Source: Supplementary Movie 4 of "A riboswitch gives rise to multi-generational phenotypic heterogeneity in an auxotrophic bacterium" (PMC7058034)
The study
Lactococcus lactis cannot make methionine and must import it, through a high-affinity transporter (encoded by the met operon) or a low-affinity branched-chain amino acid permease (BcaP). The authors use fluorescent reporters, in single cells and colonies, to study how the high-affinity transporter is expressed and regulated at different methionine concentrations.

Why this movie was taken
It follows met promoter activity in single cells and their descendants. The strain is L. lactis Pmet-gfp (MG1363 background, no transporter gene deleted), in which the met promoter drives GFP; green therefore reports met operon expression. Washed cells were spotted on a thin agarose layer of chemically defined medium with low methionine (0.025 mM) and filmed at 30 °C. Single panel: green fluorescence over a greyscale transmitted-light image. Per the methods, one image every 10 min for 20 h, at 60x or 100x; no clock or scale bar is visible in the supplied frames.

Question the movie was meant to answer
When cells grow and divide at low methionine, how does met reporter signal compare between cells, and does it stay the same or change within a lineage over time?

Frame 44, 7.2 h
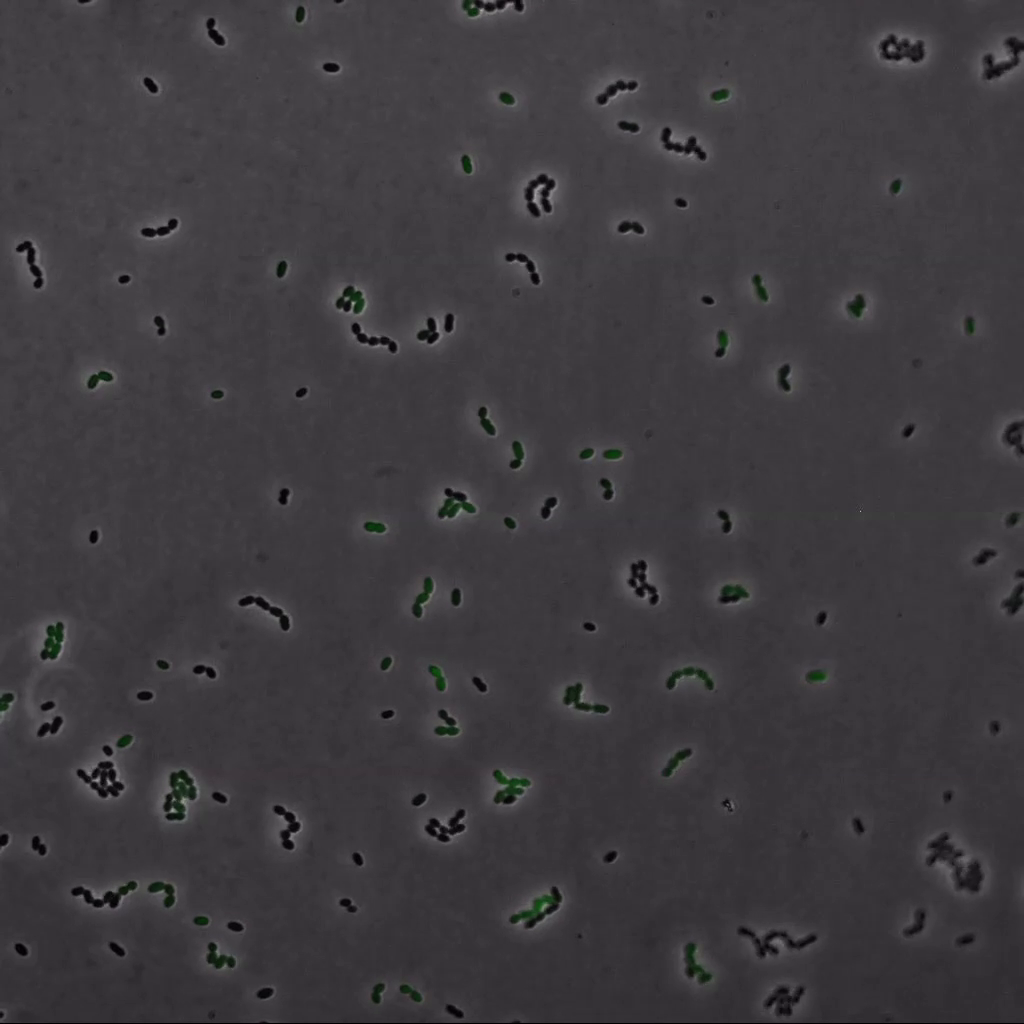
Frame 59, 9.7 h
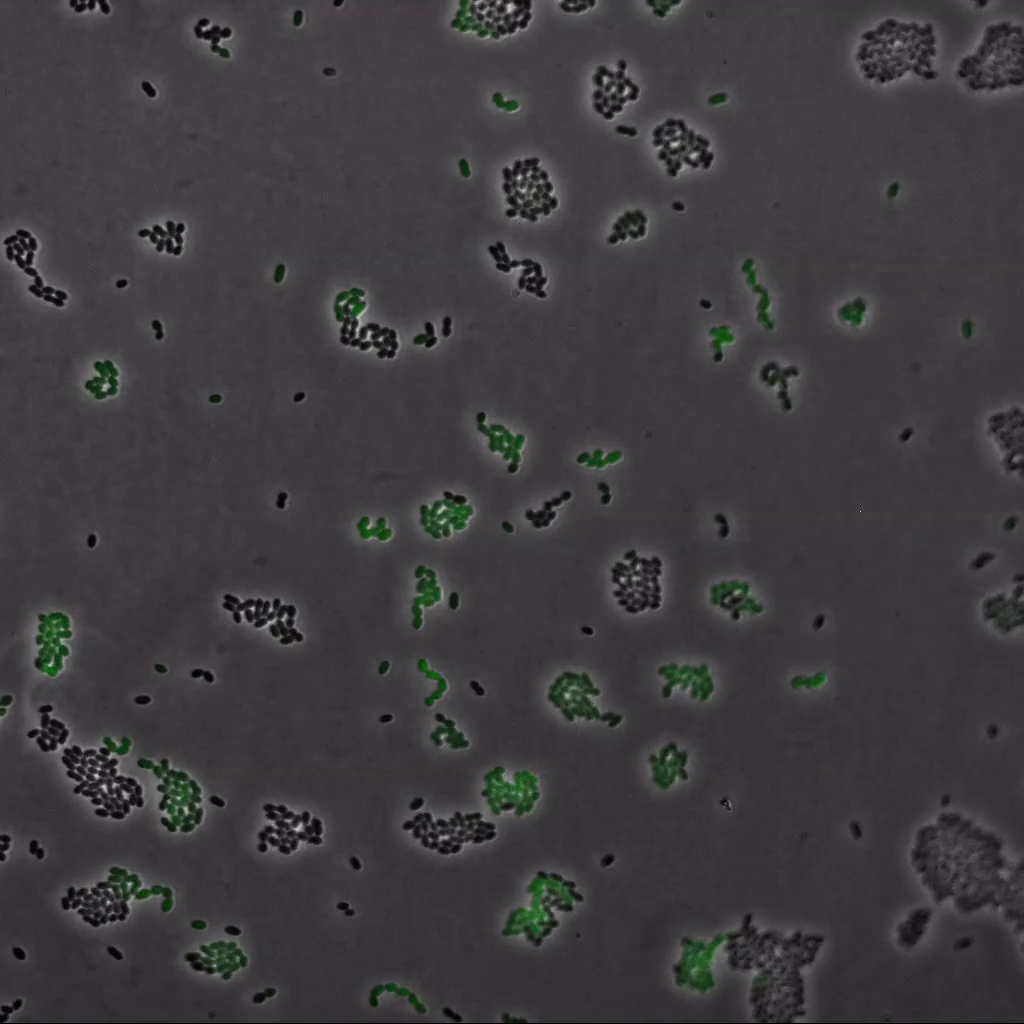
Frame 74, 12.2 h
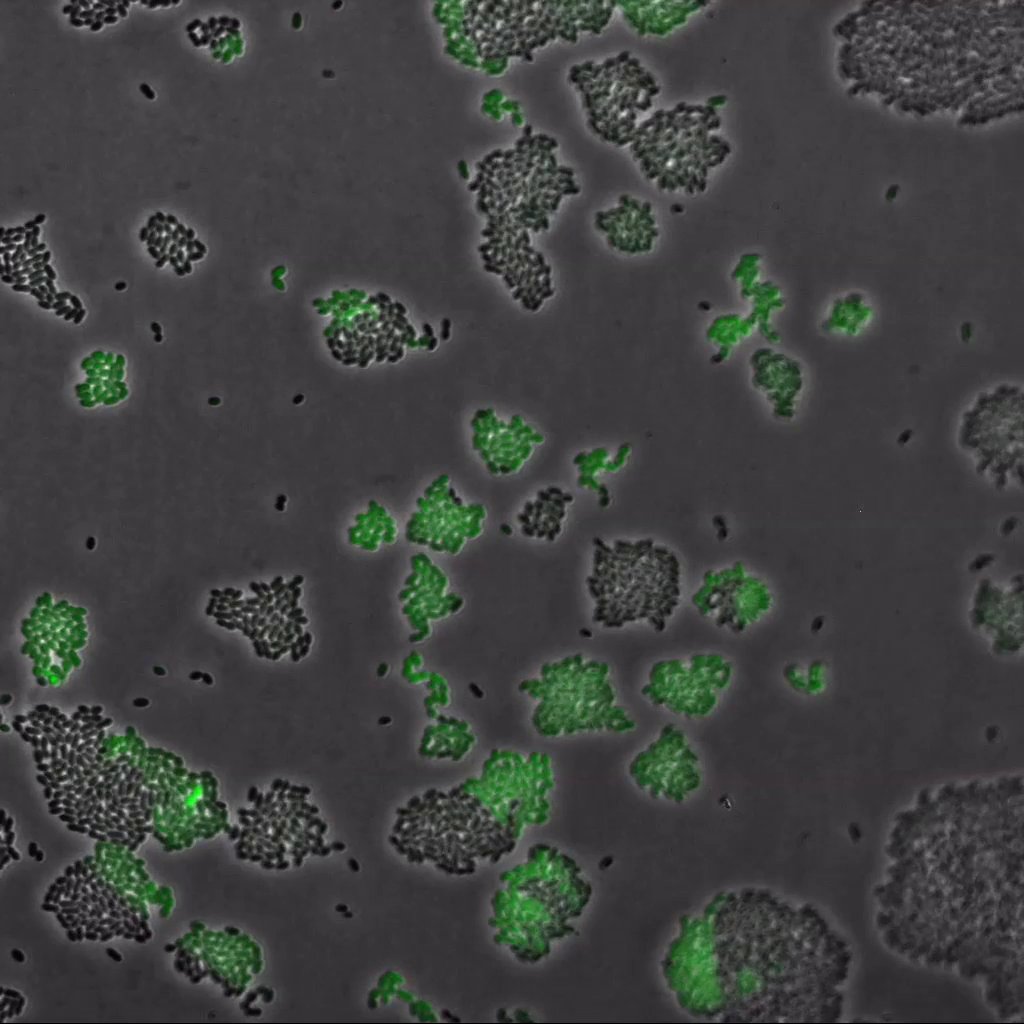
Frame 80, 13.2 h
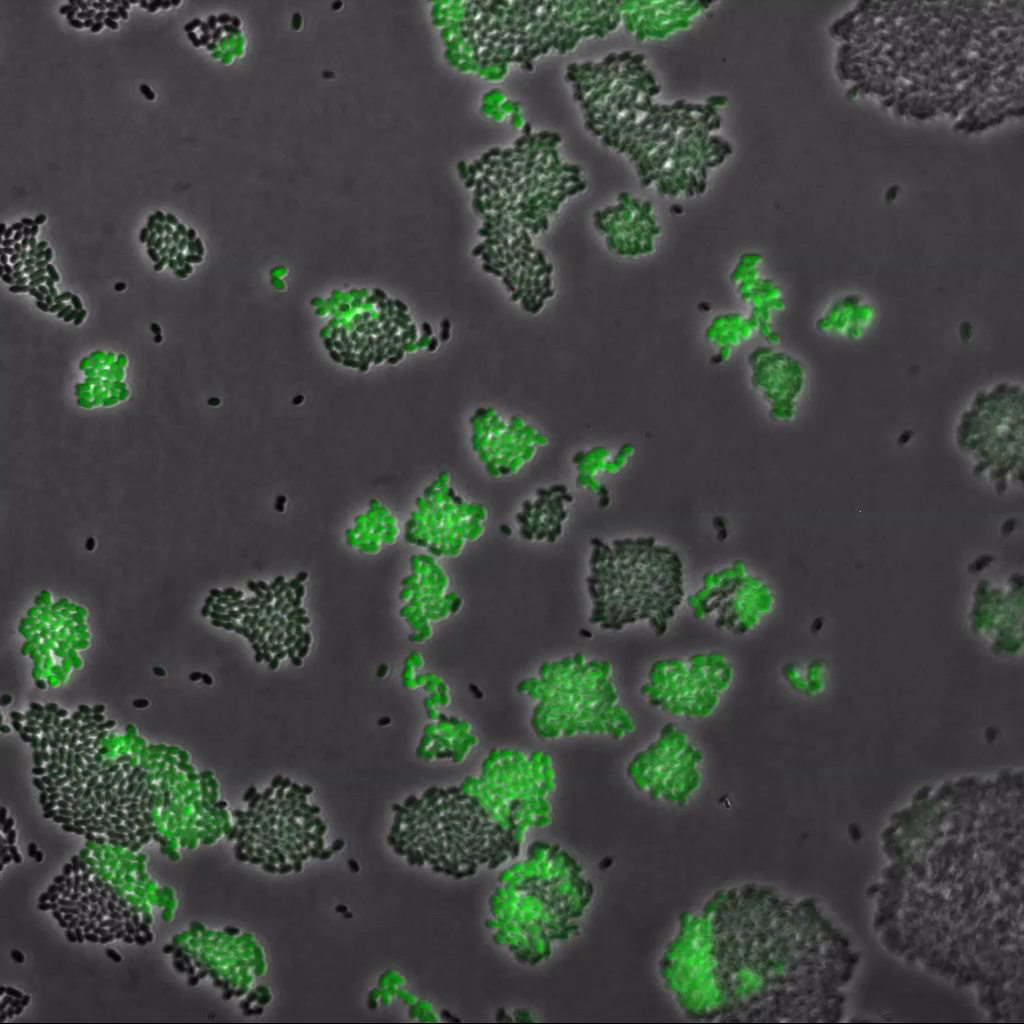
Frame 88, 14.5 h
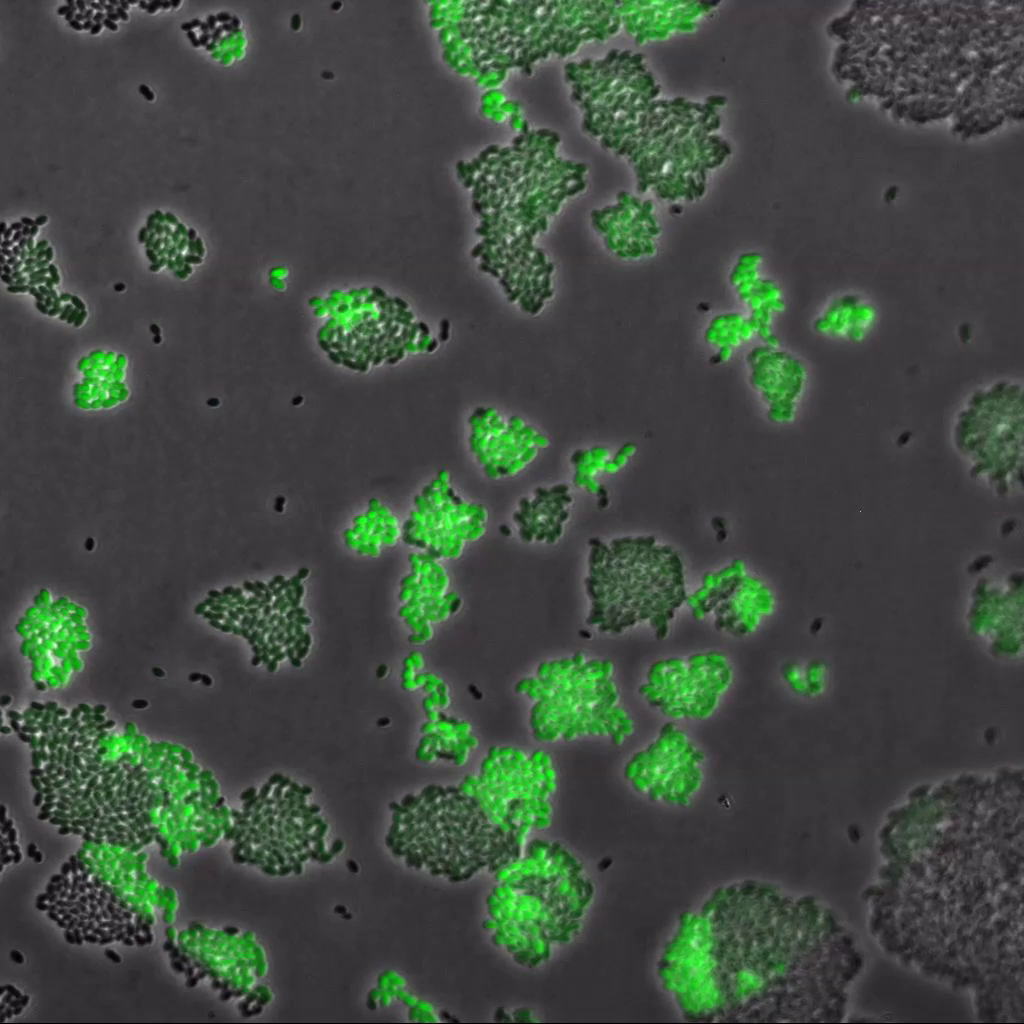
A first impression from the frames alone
A whole dark lineage appears to convert to strong met expression, starting before the general late rise. In the frames this chain has little or no visible GFP at 8.0-9.7 h, becomes faint by about 10.2-10.8 h, and is nearly as bright as its fluorescent neighbours by 13-14.5 h. Most other dark lineages gain only a faint signal, and only from about 11.8 h. This is neither a rare single-cell switch nor the weak graded rise: many cells of one lineage change together, and the lineage ends close to the 'on' class. Inference: the lineage may have sat near a switching threshold, with an inherited low transporter, methionine pool or regulator level, and crossed it as methionine fell. Alternatives are weak expression below detection from the start, or invasion and overlap by the adjacent fluorescent lineage.

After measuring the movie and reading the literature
A faintly glowing family brightens with its neighbours
One bacterial family that looked dark already glowed faintly before its first division and later brightened at the same time as 39 other growing families, though it gained more light than its faint start would simply predict.

Lactococcus lactis on little methionine forms families that express the methionine transporter strongly or weakly. The first reader saw one dark chain become nearly as bright as its neighbours, ahead of the general late rise.

What limits my account comes first. For 25 frames the chain is as dark as 14 other founders, so weak expression from time zero is not shown. Before the late rise it climbs 1.55-fold, while ON families stay level (median 1.04; 1 of 25 equals it). That supports the reader. But the climb is 3 units of an eventual 66, shrinks to 1.3-fold in dark-phase pixels, and is missing from the thin tail, so crowded cells may cause it. Its late gain also matches ON families and exceeds a linear prediction by about 2 SD.

What was seen is otherwise plain. The chain is one family, traceable to a cell or pair standing alone. It stays clear of bright colonies until the rise is under way, and the ground near them carries no green. It ends at 0.83 of the mean of 25 ON families, against 0.32 for 13 OFF families. It was not dark at 8-9.7 h: green is detectable at frame 28, before division, in this founder and in none of the 14 others that began at the floor. It then sits at 0.20-0.34 of ON until frame 66. Its late rise passes 10, 25, 50 and 75% at frames 72, 75, 79 and 84; ON medians are 72, 75, 78, 83 and OFF medians 74, 77, 80, 85, over 40 families.

The rise is probably not display gain: 10 of 11 non-growing objects hold nearly still, and the exception touches a labelled neighbour. It coincides with slowing growth. Methionine depletion, and GFP no longer diluted, are untested causes.

A second family, label 19, ends between the classes, so intermediates number 2 of 40. Movie 2 is this same movie in the frames compared. In Movie 1, four of five weak families gain without reaching ON. At 1 mM there is no sustained rise.

The paper already says GFP- cells weakly express the transporter, shows continuous colony brightness at 0.025 mM, and cites this movie for unspecified switches. The chain is best read as an intermediate expresser brightening with the field, and should not be counted as a clean off-to-on switch without raw GFP.

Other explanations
1. Lineage-wide threshold crossing, as first inferred: about 20%. For: catch-up toward ON and the x1.55 pre-rise climb. Against: signal already present, shared late timing, flat thin tail until frame 68; OFF lineages (0.02 to 0.32 of ON) and label 19 (0.22 to 0.62) also gain on ON. The deciding test, tracking every cell in raw GFP, cannot be run on this file.
2. Invasion or glow from neighbours: about 1%. Gap to colony 23 is 72 px at frame 36 and 10.8 px at frame 72; empty ground nearby reads 0.0-0.1.
3. Display gain or exposure: under 3% for the late rise. Of 11 non-growing objects, 8 dark ones stay at 0-3.4 and 2 bright ones change little (21.9 to 22.9, 22.3 to 27.7). One goes against this (label 41, 7.6 to 32), but a labelled neighbour touches it by frame 80 (1 px) and was 3.6 px away at frame 66, so label bleed is likely.
4. Piled-up cells: may explain the small pre-rise climb and some of the final level (centre 80, tail 65), not the whole rise.
5. GFP maturation or lost dilution without more transcription: cannot be separated here.

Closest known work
Nearest: PMC7058034 (source, opened): same strain and movie; weak expression in GFP- cells, continuous colony brightness and rare switching. Left as new: only the time course of intermediate families (2 of 40) and the shared timing of the late rise.
PMC10359894 (opened, passages): E. coli mar sub-lineages share inherited promoter activity, most varied at intermediate inducer; different system, steady inducer.
PMC7375092 (opened, passages): same group's L. lactis sensors; graded cysteine reporter; no such lineage in passages read.
PMC12456302 (abstract only): microcolonies inherit founder state, erased in stationary phase.
PMC3771891 (abstract only): met T-box with CodY control in S. aureus.

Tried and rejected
Movie 2 as a replicate: identical frames. Neighbour glow. Display gain (with label 41 as the exception noted). A distinct earlier late-rise onset: not found in 40 lineages, but the absolute pre-rise test was not clean and is reported against me. OFF growth comparison: not used, because the mask drops grey colony interiors around frames 56-80. First lineage series returned nothing, rerun. Search for the L. lactis diauxic-shift paper did not return it.

